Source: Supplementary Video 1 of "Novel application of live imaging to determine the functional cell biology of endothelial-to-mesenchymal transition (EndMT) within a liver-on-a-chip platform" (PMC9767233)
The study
The authors build a fluorescent reporter of EndMT, in which endothelial cells lose endothelial features and gain mesenchymal ones, and use it for live imaging in a two-channel microfluidic chip. Human liver sinusoidal endothelial cells (LSECs) are seeded on the underside of a porous membrane (7 µm pores), with HepG2 hepatocyte-line cells in the channel above.

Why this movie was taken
It is the untreated control. Green is CNN1-Rep, eGFP driven by the calponin-1 promoter, introduced into the LSECs by lentivirus 24 h before seeding. Red is false colour for the hepatocyte layer, not a reporter. Single panel. The methods describe z-stacks of each field about every hour over 24 h, combined into a time-lapse; this file has 20 frames, with no clock or scale bar.

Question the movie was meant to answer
Without added cytokines, how much reporter signal do the LSECs show, and do the green cells change shape or position over time?

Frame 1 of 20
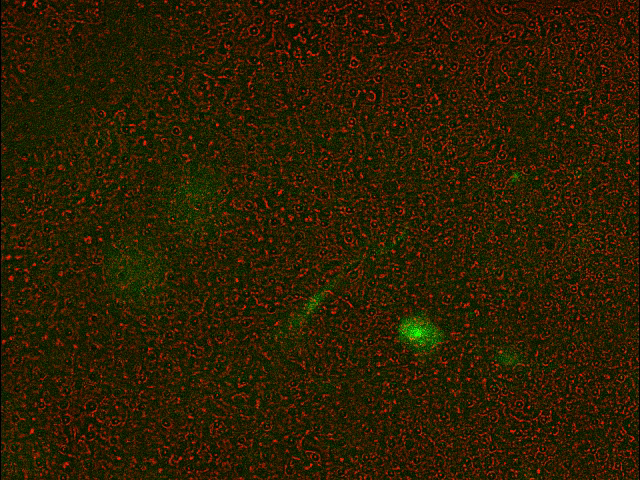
This chip rebuilds the liver's sinusoid wall: LSECs line the underside of a porous membrane, and HepG2 cells above stand in for hepatocytes, with the pores allowing soluble signals to pass between them. Healthy LSECs are thin, flat lining cells. In EndMT, known from other work to be driven by TGFβ through Smad and SRF-linked transcription, endothelial cells build a contractile actin apparatus that includes calponin-1, and often elongate and migrate. CNN1-Rep reports activity of that promoter, and this untreated chip tests how much arises without added cytokine.

At the start, the promoter is already active in a few LSECs, and unevenly. One compact, oval cell carries strong signal, while a neighbour is drawn out into a long, thin spindle with weaker signal. A few fainter patches include two broad, diffuse ones that may be spread or out-of-focus cells. Elsewhere signal is near background, but silent cells cannot be told from untransduced ones. The basal expression could reflect culture stress, spontaneous partial EndMT or differences in viral copy number, and the spindle shape alone does not prove transition. Individual HepG2 cells are not resolved; many of the small rings in that layer are probably membrane pores.

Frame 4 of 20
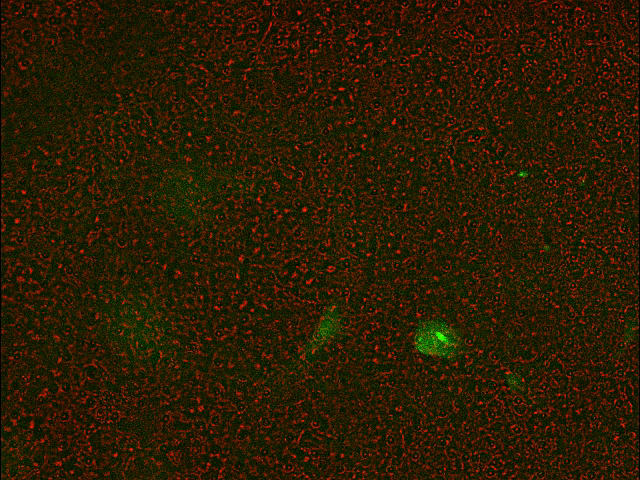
The LSECs carrying CNN1-Rep signal are remodelling and moving without added cytokine. Over roughly three hours, if frames are hourly, the spindle cell withdraws its long process into a compact body, then draws out again modestly with a short tail on the opposite side, its body shifting just over half a compact length. The spindle was thus a passing posture rather than a settled mesenchymal shape. Loss of adhesion at the tip followed by actomyosin contraction probably drove the withdrawal.

The strongest reporter cell steps about half a body length away from that neighbour in the first interval, then stops, while its outline turns angular and rounds again. Its signal gathers into a small core that narrows to a rod, yet its total signal hardly changes. The eGFP is therefore being redistributed, probably by thickening around the nucleus, rather than made in a burst.

Of the two broad patches, one travels about its own width away from the other, so it is a moving cell rather than fixed haze. It stays round and constant in size, which suggests a cell lying out of the focal plane. No new strongly reporting cell appears.

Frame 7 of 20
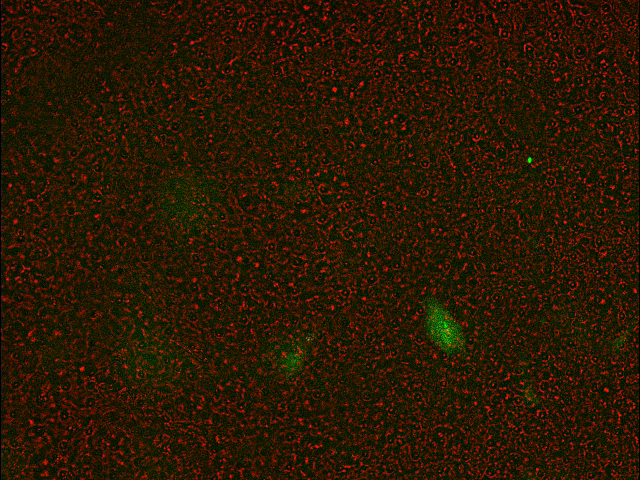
The reporter-positive LSECs keep cycling through shapes, and the weaker former spindle cell has now clearly crawled. It travels most of a body length along its own axis, away from its bright neighbour. It moves fastest at first, while stretched, then shortens and slows. It advances toward the side where the short tail had formed, so that "tail" was probably a leading protrusion. This fits crawling by front extension and actomyosin-driven rear retraction.

The brightest cell shifts far less overall. It throws out a pointed corner, pulls in to a compact oval, then elongates and tapers at one end. Its dense rod is gone by the next frame, which weakens a stable eGFP aggregate and favours transient thickening or focus.

The lower broad patch drifts farther, while the upper one stays put; the lower one's slight fading is little more than that of the whole field. Fainter reporter cells move in from the field's margin beyond the bright cell, so some positive cells arrive by migration. No new strong reporter cell appears among the residents, and whether the motility reflects partial EndMT or ordinary endothelial movement remains open.

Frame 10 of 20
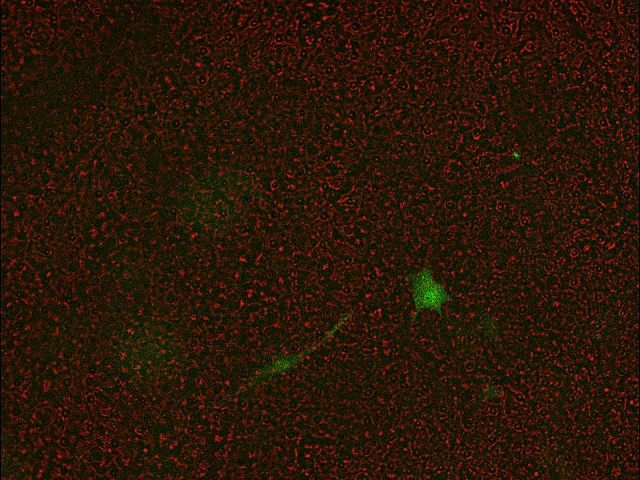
The reporter-positive LSECs keep switching between compact and stretched states, and the brightest one now crawls steadily in one direction, covering most of a body length. It first narrows, its CNN1-Rep signal gathering along a ridge that runs into a tapered tail. It then loses the tail, broadens into a triangle moving away from that end, and finally puts out several short points. This sequence fits rear contraction and release, followed by multidirectional protrusion. The returning and vanishing ridge again points to transient thickening or folding rather than a burst of transcription, because dispersing signal does not require eGFP to be made or destroyed.

The weaker cell draws out at both ends into a thin spindle longer than its body, while the body moves little until the last interval. Its spindle form is therefore recurrent, probably from opposing protrusions anchored at their tips, with no committed direction.

The upper broad patch, previously still, now drifts while the lower one holds position. Faint patches beside the bright cell also rearrange, but I cannot follow their identities. No new strongly reporting cell appears.

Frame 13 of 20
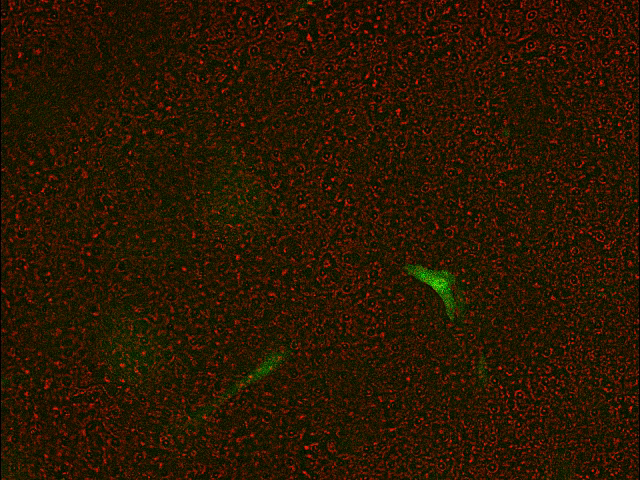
The brightest LSEC trades its several short points for two long arms and ends up stretched rather than travelling. It first extends one arm from a rounded body, then narrows into a spindle, and finally bends into a crescent with a bulge on its outer side. The smooth concave edge suggests a contractile actin cable under tension between two anchored tips, although actin and adhesions are not labelled. Its body shifts little, so the crawl noted earlier has not become sustained.

The weaker cell loses its symmetry. Its process toward the bright cell thins to a thread, probably a retraction fibre, and disappears, leaving a blunt end while the opposite process lengthens. This suggests it is repolarising along its earlier line of travel, though its body has scarcely moved.

A faint neighbour appears to come up against the bright cell's lower arm; contact or overlap cannot be distinguished. No new strongly reporting cell appears, so the CNN1-Rep activity remains confined to few cells while their shapes keep changing.

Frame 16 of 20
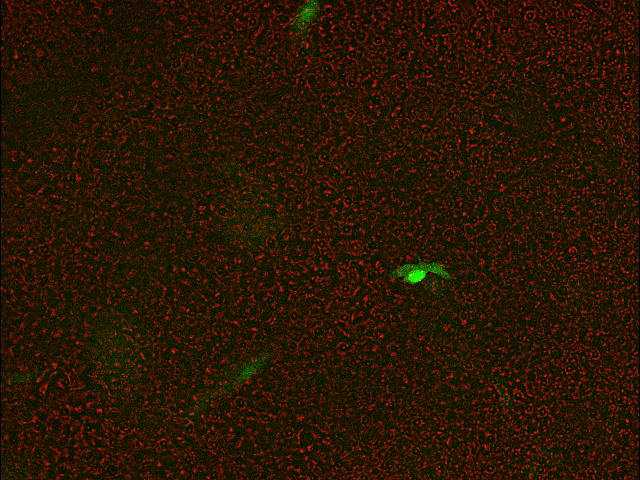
The brightest LSEC releases one anchor and resumes crawling. Its lower arm thins to a thread while the opposite end broadens, and the body then moves away from the thread by less than one cell length before stalling. The thread is gone by the end, as expected if rear adhesions hold a retraction fibre until it detaches. The cell finishes as a thin arch with an intensely CNN1-Rep-positive oval on its concave side. The cell's total signal does not rise as the oval appears, so its own cytoplasm has probably heaped up around the nucleus. An overlapping second bright cell would have added signal, and promoter induction is not needed.

The weaker LSEC creeps along its earlier line of travel as its blunt end retreats, modestly supporting repolarisation, but its leading process also shortens and fades.

A reporter-positive, elongated cell progressively enters across the field's upper edge, and a fainter spindle comes in from the margin beyond the weaker LSEC. Both add visible positive cells by migration rather than by showing that a resident silent cell has switched on the promoter.

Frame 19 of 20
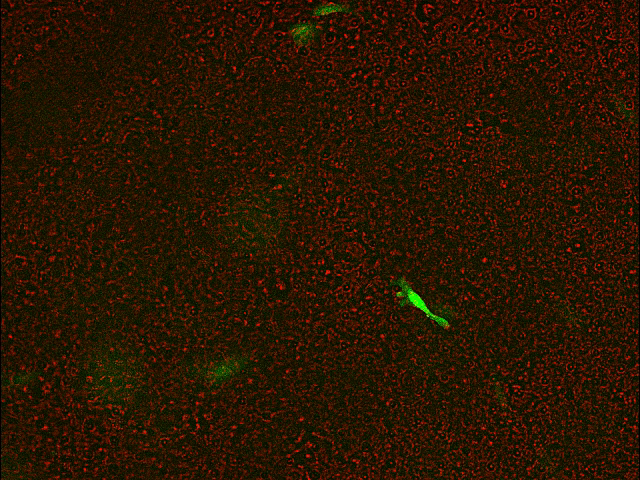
The LSEC that entered at the upper edge has probably divided. It was still elongated at first, then pulled in to a smooth, intensely CNN1-Rep-positive oval, and one frame later two dimmer, separate cells lie there. Mitotic rounding thickens a flat cell and concentrates its eGFP; respreading daughters share that eGFP, so the flash and fading need no change in promoter activity. Chromosomes and cleavage are not visible, so a second cell arriving is possible but less likely. Division would add a reporter-positive cell by inheritance.

The brightest LSEC absorbs its oval into one spiky body, favouring heaped cytoplasm over an overlapping cell. It then spreads and shifts less than one body length toward its former concave side, before narrowing into a spindle with a lobed end and a thin, broad-tipped process. It has repolarised, without sustained migration.

The weaker LSEC creeps early, then slows as its leading process withdraws, leaving a short, diffuse body.

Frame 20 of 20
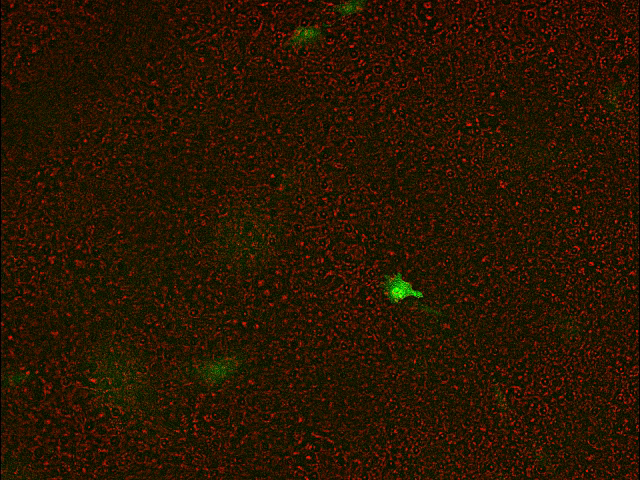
The brightest LSEC completes a crawling step, showing which end was leading. Its body moves about half a compact body length into the lobed end, which broadens into a spiky front, while the long, broad-tipped process shortens to a stub. Front adhesions probably held while actomyosin pulled the rear in. CNN1-Rep signal is now less concentrated across the wider body, as expected when a thick spindle flattens. A faint streak near the vacated process could be a retraction fibre or the dim neighbour already beside it.

The two cells near the upper edge move farther apart, and one now trails a thin, curled thread toward the other. It could be an ordinary retraction fibre, or a remnant of the bridge that joins sister cells after division (described in PMC6174351), so it strengthens the division reading without proving it. The weaker LSEC stays short and diffuse, and the broad patches shift little.

Across this untreated field, then, strong CNN1-Rep activity stays confined to a few LSECs that change shape repeatedly and crawl intermittently. The brightest cell's total signal has stayed within about 15% of its average throughout, so its flashes were changes of shape, not of promoter output. Baseline motility alone therefore cannot be read as EndMT; the cytokine-treated chip provides the needed comparison.

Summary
In this rebuilt sinusoid wall, LSECs beneath a porous membrane face HepG2 cells above, and CNN1-Rep reports calponin-1 promoter activity, part of the contractile programme that rises in EndMT. Without added cytokine, a few LSECs already report at frame 1. Over 20 frames (about 19 h if hourly), they alternate between compact, spindle and branched forms. The weaker cell withdraws a long process by frame 4, crawls by frame 7, stretches again through frames 10–13 and is short by frame 20. The brightest cell makes a short step at the outset, crawls steadily through frames 7–10, bends into a crescent at 13, becomes an arch with a dense oval at 16, and advances behind a spiky front at 20. These changes fit cycles of protrusion, adhesion, actomyosin contraction and rear release, though none of that machinery is labelled. Another positive cell enters from frame 13 and probably divides by 19. Reporter activity does not visibly spread among resident cells.

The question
The movie answers this partly. Reporter signal is sparse: one strong LSEC, one weaker cell and several faint or diffuse patches at frame 1. By frame 20 two moderate cells near the upper edge have been added by entry and probable division, and a few fainter cells have crossed other margins. With the same brightness cut, sampled frames show 2–4 positive patches here and 11–18 in the cytokine-treated companion movie, though exposure and display scaling may differ. The brightest cell's total signal stays within about 15% of its average, so its promoter output shows no clear change. Shape and position clearly change: compare frames 1, 7, 13, 16 and 20. The weaker cell ends about two compact body lengths from its start, the brightest less than one. The baseline level remains uncertain because transduced but silent cells are invisible, local intensity follows cell thickness and focus, and this is one field. The movie cannot show whether the positive cells are undergoing EndMT.

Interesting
1. The two main cells differ in persistence more than in activity. Their bodies cover similar total paths, but the weaker LSEC keeps its heading and ends about three times farther from its start, while the brightest repeatedly reverses. Strong calponin-1 promoter activity might go with unstable polarity, or the difference may be chance. Confidence is high for these two paths, low for any link. Track many cells with a constitutive second fluorophore, then perturb calponin-1.

2. The brightest LSEC forms a dense oval at frame 16 and later reabsorbs it, with no rise in its total signal as the oval appears. Perinuclear heaping is likeliest; partial entry into a 7 µm pore is a speculative alternative. Confidence is good that it is the cell's own cytoplasm redistributed, low on cause. Examine individual z-slices with nuclear and membrane labels, and compare pore-free membranes.

3. A reporter-positive LSEC probably divides at frames 17–19, so positive cells could increase by inheritance without new promoter activation. The two resulting cells carry similar signal and one trails a thread toward the other at frame 20. In the treated companion movie an elongated cell likewise gives way to a bright doublet and then two dimmer cells. Confidence is moderate to good; an arriving cell is the main alternative. Image H2B-labelled nuclei every few minutes and use a destabilised GFP reporter to separate inherited from new signal.

